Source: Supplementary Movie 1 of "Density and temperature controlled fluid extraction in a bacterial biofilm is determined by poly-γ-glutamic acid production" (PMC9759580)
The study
The authors place small drops of Bacillus subtilis on biofilm-promoting MSgg agar, film the first hours of colony growth under a temperature-controlled microscope, and compare the wild type with mutants and different growth conditions.

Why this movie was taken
It is part of the basic description of early growth in the wild-type isolate NCIB 3610 at 38 °C. A 3 µl drop of cells (OD600 = 1) was left to dry on the agar; drying leaves a dense ring of cells at the drop's edge (the 'coffee ring') and a sparser interior. The view is brightfield, in grey levels, from below through about 4 mm of agar, so it shows the underside of the colony. There is no fluorescent marker. Part of the round colony is in view, with bare agar outside it. The printed clock runs from 40 to 430 min, about 2 min per frame. Scale bar 500 µm.

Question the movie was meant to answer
How do the edge and the interior of the colony change in appearance during the first hours of growth, when, and where?

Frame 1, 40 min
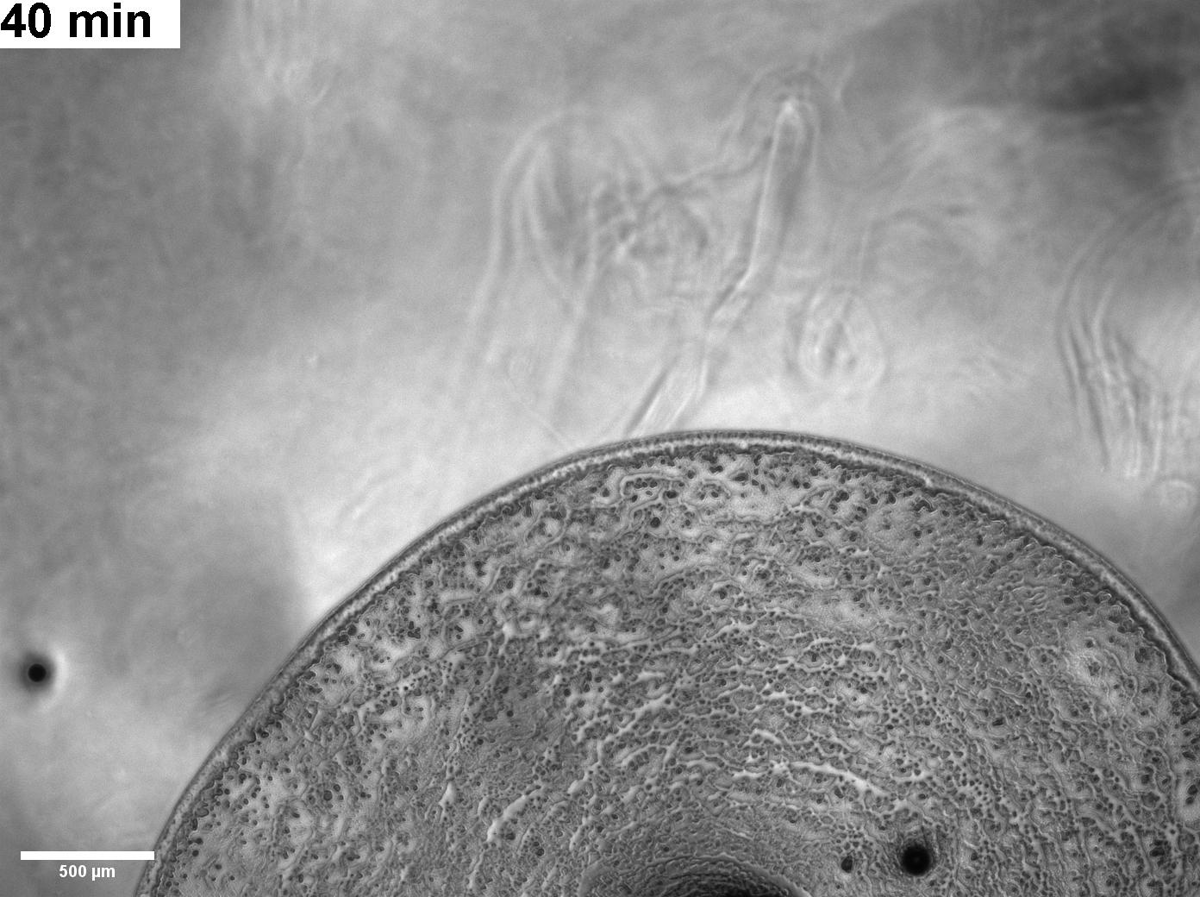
Bacillus subtilis NCIB 3610 is beginning to turn a dried drop of separate cells into a biofilm. From other work, cells on MSgg divide as rods and split into motile and matrix-producing types. Once Spo0A activity and SinI relieve SinR repression, matrix producers stay joined in chains and secrete exopolysaccharide, TasA fibres and the BslA surface coat, while surfactin helps the colony spread. The founders are not evenly spread: drying packed them into a rim and left the interior sparser, so crowding, nutrient supply and contact with fresh agar differ between the two from the start. The movie asks whether edge and interior therefore develop at different times and in different ways.

At 40 min the population still carries the imprint of drying. The coffee ring is a narrow, smooth, continuous band, with no cells visibly advancing onto the bare agar. Inside it, the cells form an uneven, patchy layer of small dark clumps, meandering strands and paler, probably thinly populated gaps, some aligned roughly parallel to the rim. Contrast comes from how cells and surface relief bend and absorb light, so darkness is only a rough guide to cell density. Single cells, chains and matrix cannot be resolved, and growth cannot be judged from one frame; the cells are probably still adjusting to the new medium or in their first divisions.

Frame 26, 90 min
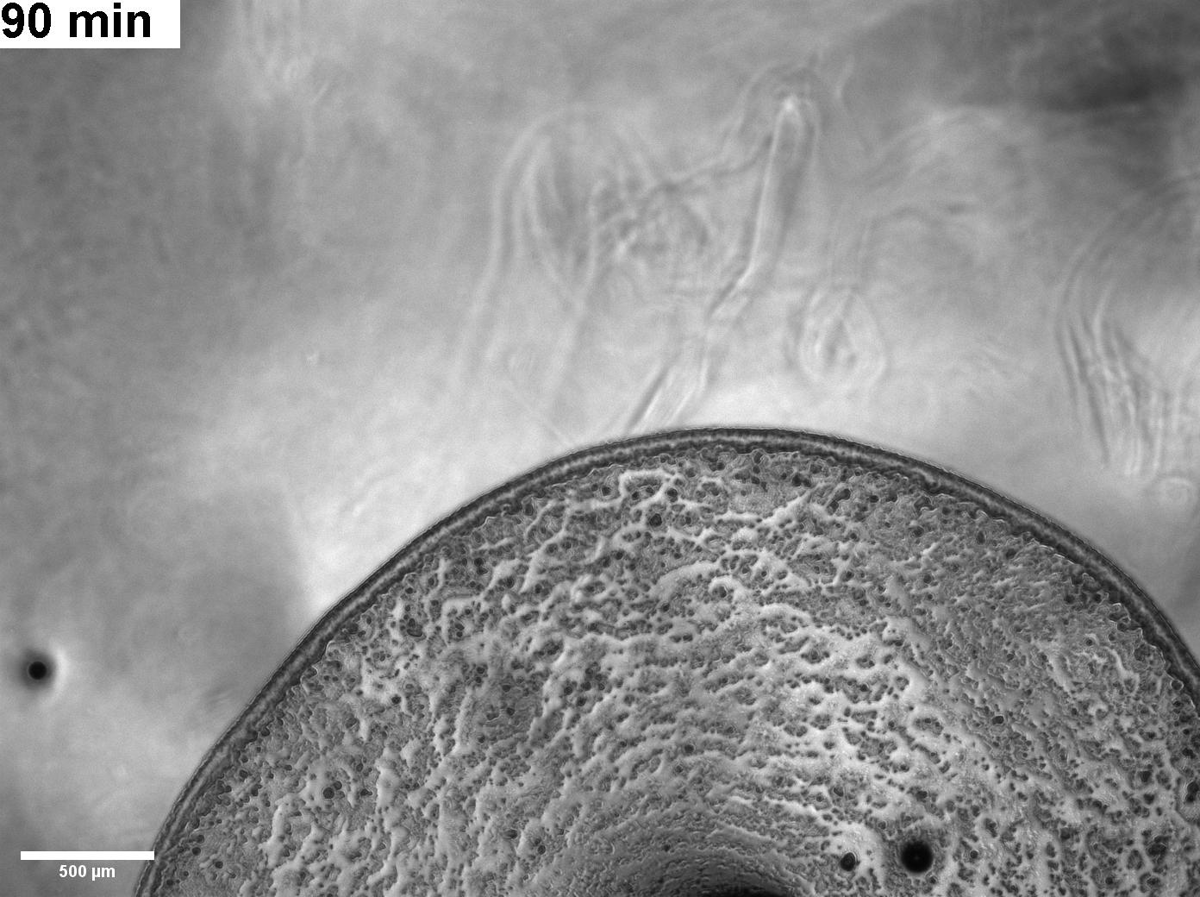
The colony is reorganising within its original footprint: the interior film coarsens and the rim thickens optically, but the outer edge makes no clear advance onto bare agar. In the interior, thin pale strands widen and join, first midway to the centre by about 56–64 min and then closer to the rim. By 90 min they form broad, relief-like patches between clusters of dark spots. The change is gradual, as expected if dividing cells fill and thicken a patchy layer, probably through one or two doublings. Water drawn up from the agar, or surfactant-driven rearrangement, could contribute. Because the pale areas expand and merge, my earlier reading of them as thinly populated gaps is now doubtful; some may be growing or swelling film.

At the rim, the dark borders broaden from about 64 min and the inner margin becomes scalloped, probably as crowded cells build up thickness. Matrix production may be starting, but nothing here shows it.

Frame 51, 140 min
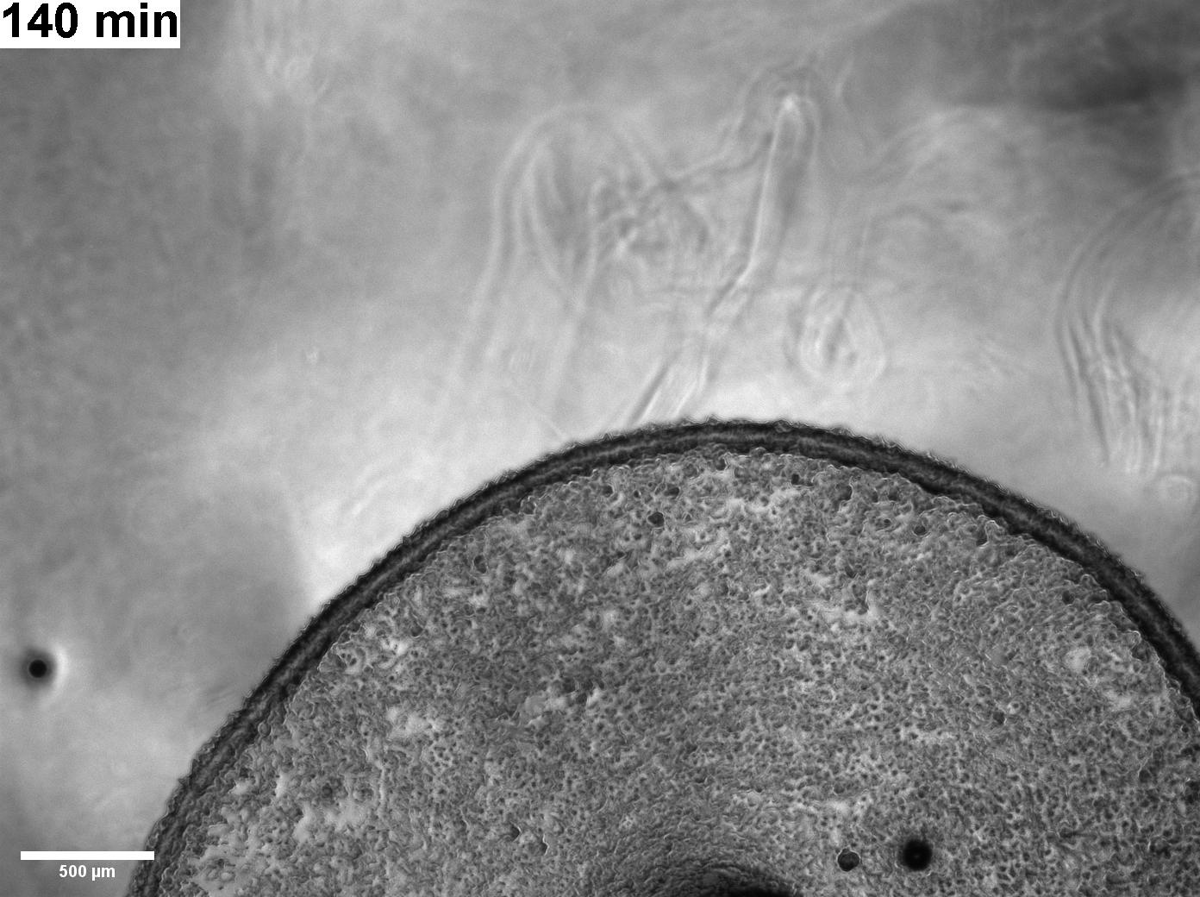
The colony is closing its patchy interior into a nearly continuous layer and has begun to push its edge outward. The pale relief gives way to a fine, pitted texture, first in the inner and middle zones by about 106–116 min and later toward the rim, leaving only scattered islands at 140 min. Dividing cells and chains probably fill and thicken the film until height differences even out; wetting or surfactant-driven spreading could help. A few dark spots near the rim keep their places, which argues against wholesale flow there. The pale areas therefore look like a transient stage of an uneven film, though whether they were gaps or swollen patches remains unresolved.

The rim darkens and its pale midline fades, consistent with crowded cells piling up. From about 124–132 min its smooth outer border turns bumpy, and by 140 min it has advanced roughly 30 µm. Local bulges suggest growth pressure pushing out cell groups, perhaps buckled chains, but neither chains nor matrix is resolved.

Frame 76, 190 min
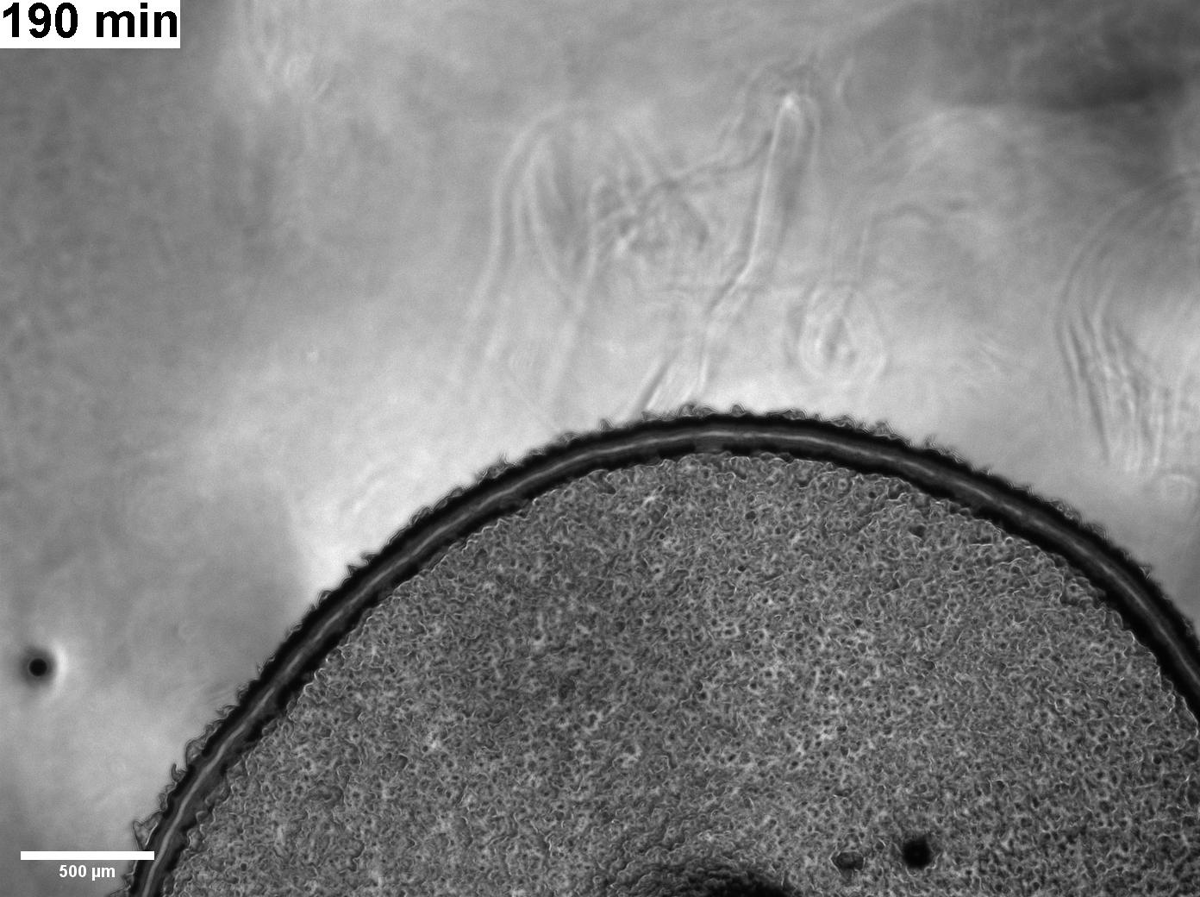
The colony now splits into two clearly different domains: an interior that has closed into one layer, and a rim that has become a thick, glossy ridge with a fraying front. In the interior, the last pale islands fill in by about 156–164 min, leaving a fine mesh whose overall look is steady although its elements keep rearranging: over 10 min the pattern is only about 0.5–0.65 correlated with itself, against more than 0.9 at the start. Growing cells shuffling and lengthening within a packed layer would do this. By 190 min the elements are slightly longer and worm-like, and several dark spots have faded in place, probably buried. They may be bundles of chained cells, but single chains remain unresolved.

The rim's flanks darken, and a pale midline returns from about 174 min, sharpening into a smooth line by 190 min. The ridge has probably become tall and rounded enough to focus light like a lens, so the midline need not mean fewer cells. The study's own labelled version of this recording reads the gloss as fluid entering the ring; cell pile-up could add height. Outside it, the bumps lengthen into curled tufts, advancing some 30–45 µm. This favours chain bundles buckling under growth pressure over free swarming.

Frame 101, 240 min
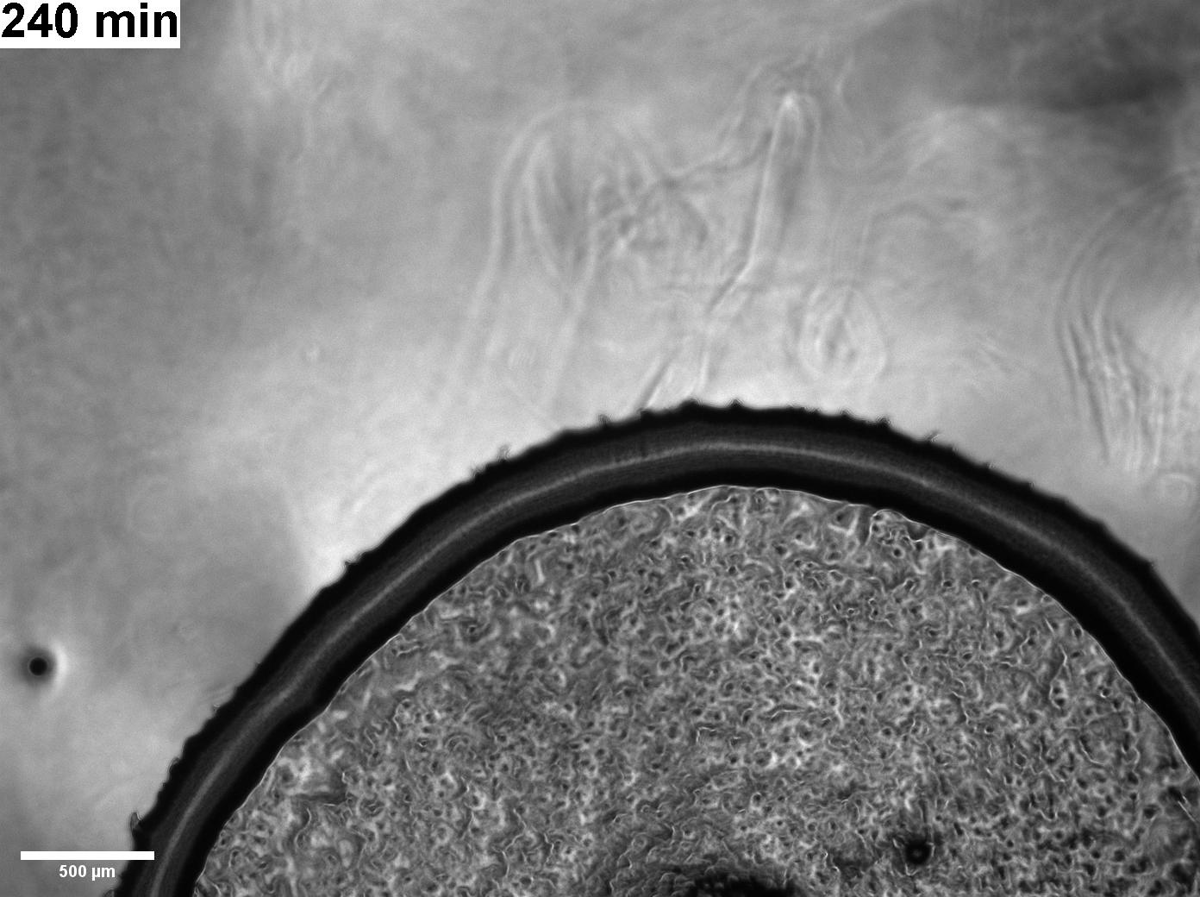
The colony's rim is spreading inward over the neighbouring film, turning a narrow ridge into a broad, smooth band. It widens from about 170 to 310 µm, yet the front gains only about 15–20 µm, so most of the new width covers former interior. The inner margin speeds up from about 1.5 to 2.5–3 µm/min, while the mesh just ahead of it keeps its place; the rim therefore overruns the film rather than pushing it inward. A pale crest that stays midway between the two margins and a featureless, dark body fit a domed liquid ridge acting as a lens, rather than a fixed cell-poor line. The study's own labelled version of this recording reads this stage as fluid propagating inward. Osmolytes or matrix from the crowded rim probably draw the water from the agar, with added cells and surfactin as possible helpers; brightfield reports none of these directly.

The curled tufts are engulfed, leaving a blunt, toothed front, while the scalloped inner margin smooths, clearly by about 216–224 min, as surface tension would do to a liquid edge.

Inside, the mesh coarsens into longer, curled elements, most clearly beside the rim from about 206–216 min, while deeper film stays more pitted. This fits chain bundles elongating and buckling.

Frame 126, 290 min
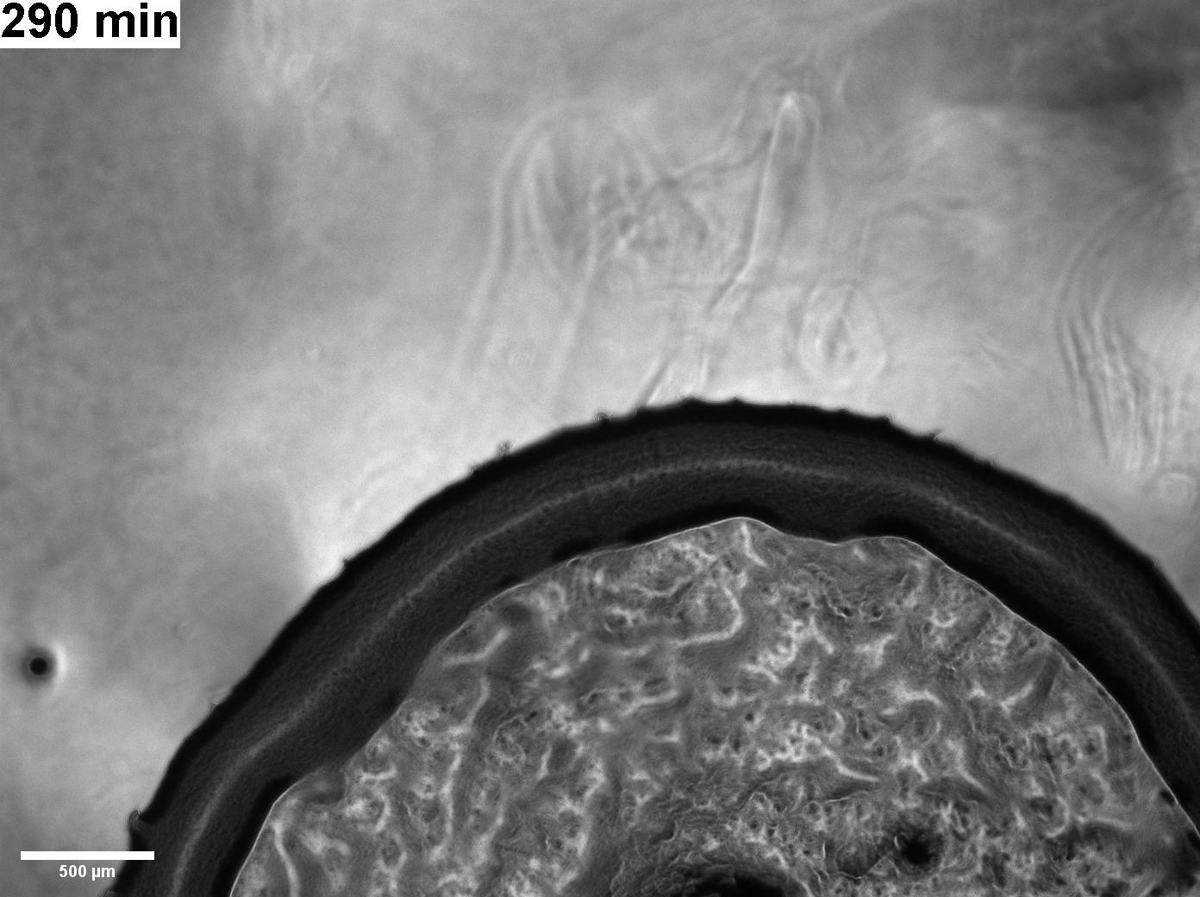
The colony's rim has become a broad, probably fluid zone in which cells appear to move, while its outer front nearly stalls. The band widens from roughly 310 to 450 µm as the inner margin advances at about 2.5 µm/min, but the toothed front gains only about 0.3 µm/min. From about 260 min the fine grain inside the band is partly replaced between frames 2 min apart, whereas interior texture stays almost the same; this is far too fast for growth alone and fits swimming or swirling cells in a wet layer. The study's own labelled version marks the band as a region of motile cells, and its velocity map of a colony at an unstated time shows swirls of several µm/s in a belt behind the edge. Single cells are not resolved here.

From about 256 min the margin becomes lobed, with broad advances separated by lagging stretches; local differences in film thickness or wetting may set how fast fluid moves. The midline dims, turns grainy and drifts inward, staying mid-band, as expected if the liquid dome is broadening and flattening.

In the interior, the fine mesh merges into smooth grey patches bordered by pale ridges, beginning beside the rim by about 248–264 min and reaching deeper film by 290 min. Its pattern is now very stable from frame to frame, so growing chain bundles are probably fusing into a thicker layer rather than flowing.

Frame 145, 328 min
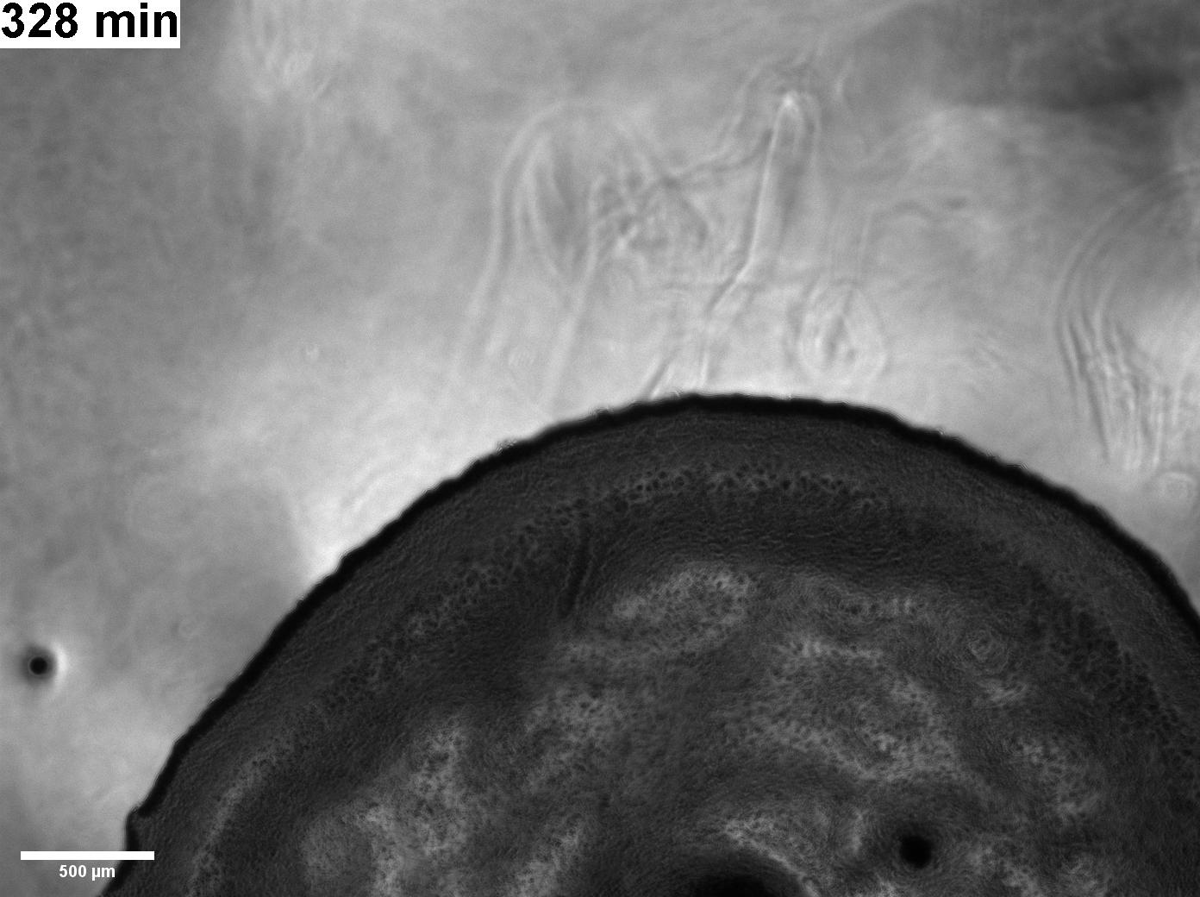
The colony's fluid rim stops overrunning the interior as the interior film thickens up to meet it. The sharp inner margin blurs first on one flank by about 302 min, then across the crest and the other flank by 316–322 min, while the interior darkens by about 40% between 300 and 330 min and its pale ridges fade into grainy patches. Interior growth has therefore probably removed the height step that marked the rim; the study's own labelled version likewise reads this as interior growth opposing and stopping the fluid. Losing the margin within about 20 min seems fast for division alone, so wetting or water uptake may have helped. A darker rim zone can still be told from the paler interior at 328 min.

Within the rim, the fine grain is replaced most completely between frames at about 290–310 min and then becomes steadier, so cell movement there probably peaks and begins to ease. The midline breaks into a belt of dark pits, perhaps clumps of cells or matrix among moving ones, or surface relief. A short radial crease appears at the former margin from about 308–316 min, possibly a fold or a seam between lobes. Outside, the film absorbs the remaining teeth, leaving a smoother front that advances about 20–30 µm.

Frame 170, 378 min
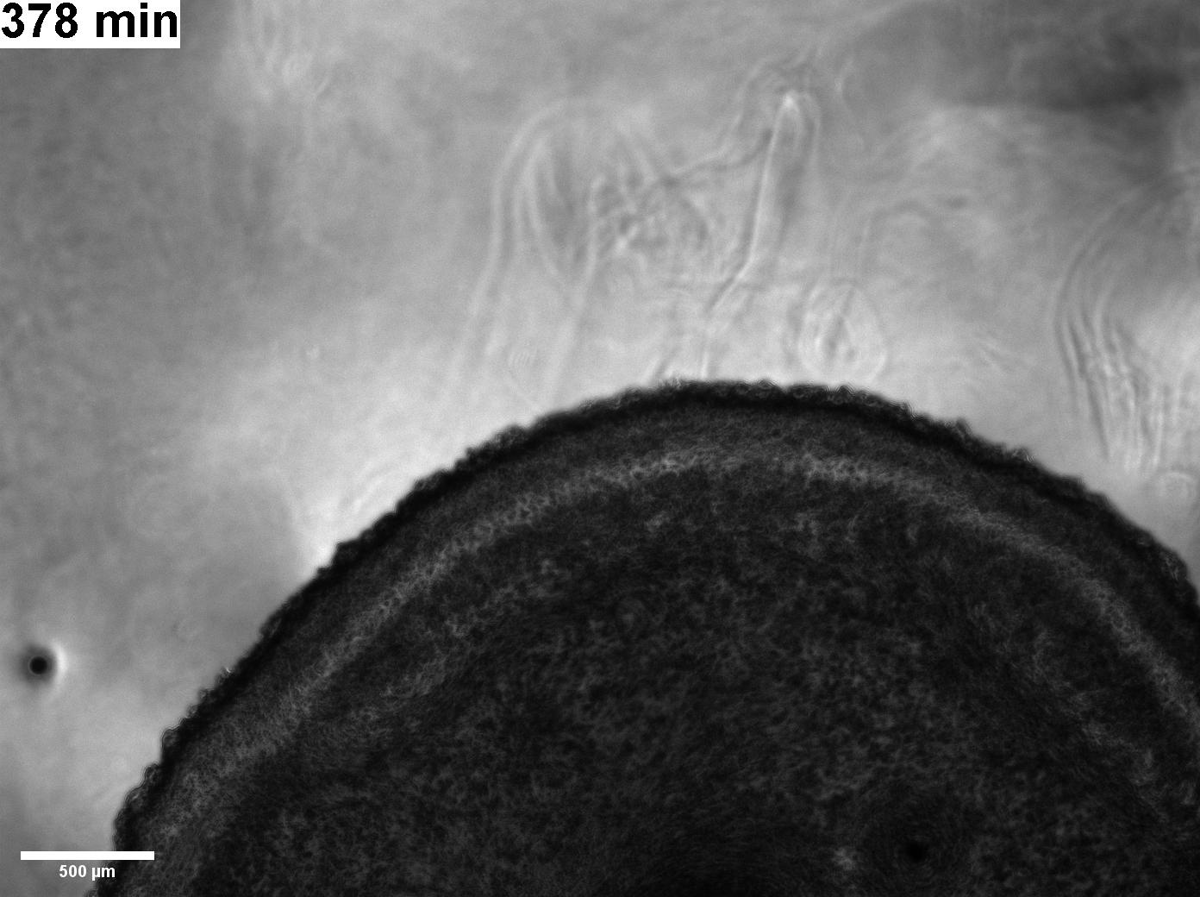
The colony's rim comes to rest and starts a second round of edge growth. The rapid replacement of grain inside the rim fades first near the front and then deeper, and by about 370 min rim texture is nearly as steady as the interior. Cells there have probably stopped moving; the study's own labelled version shows a motility arrest front travelling inward from about 364 min. In other work, matrix-producing B. subtilis disable their flagella with the EpsE clutch (PMC3000366) and trap swimmers in stationary aggregates (PMC9200279); either could act here, but neither is reported by brightfield.

The pitted belt widens inward until its speckle merges with that of the interior. The interior patches lose contrast from about 336 min and are gone by about 362 min, leaving dense, dark, grainy film, probably because added cells, and perhaps unseen matrix, scatter more light. The crease fades by about 344 min without widening, so a lasting fold is unlikely.

At the front, the smooth border roughens again from about 352 min and becomes curled tufts that advance roughly 40–55 µm by 378 min, again suggesting buckling chain bundles. A pale band also returns, first on one flank at 352 min and all round by 362 min; part of its brightening is an abrupt step between 358 and 360 min, perhaps a gap in the recording. It then narrows to a line about 300 µm behind the front. A new crest or thinner film could explain it.

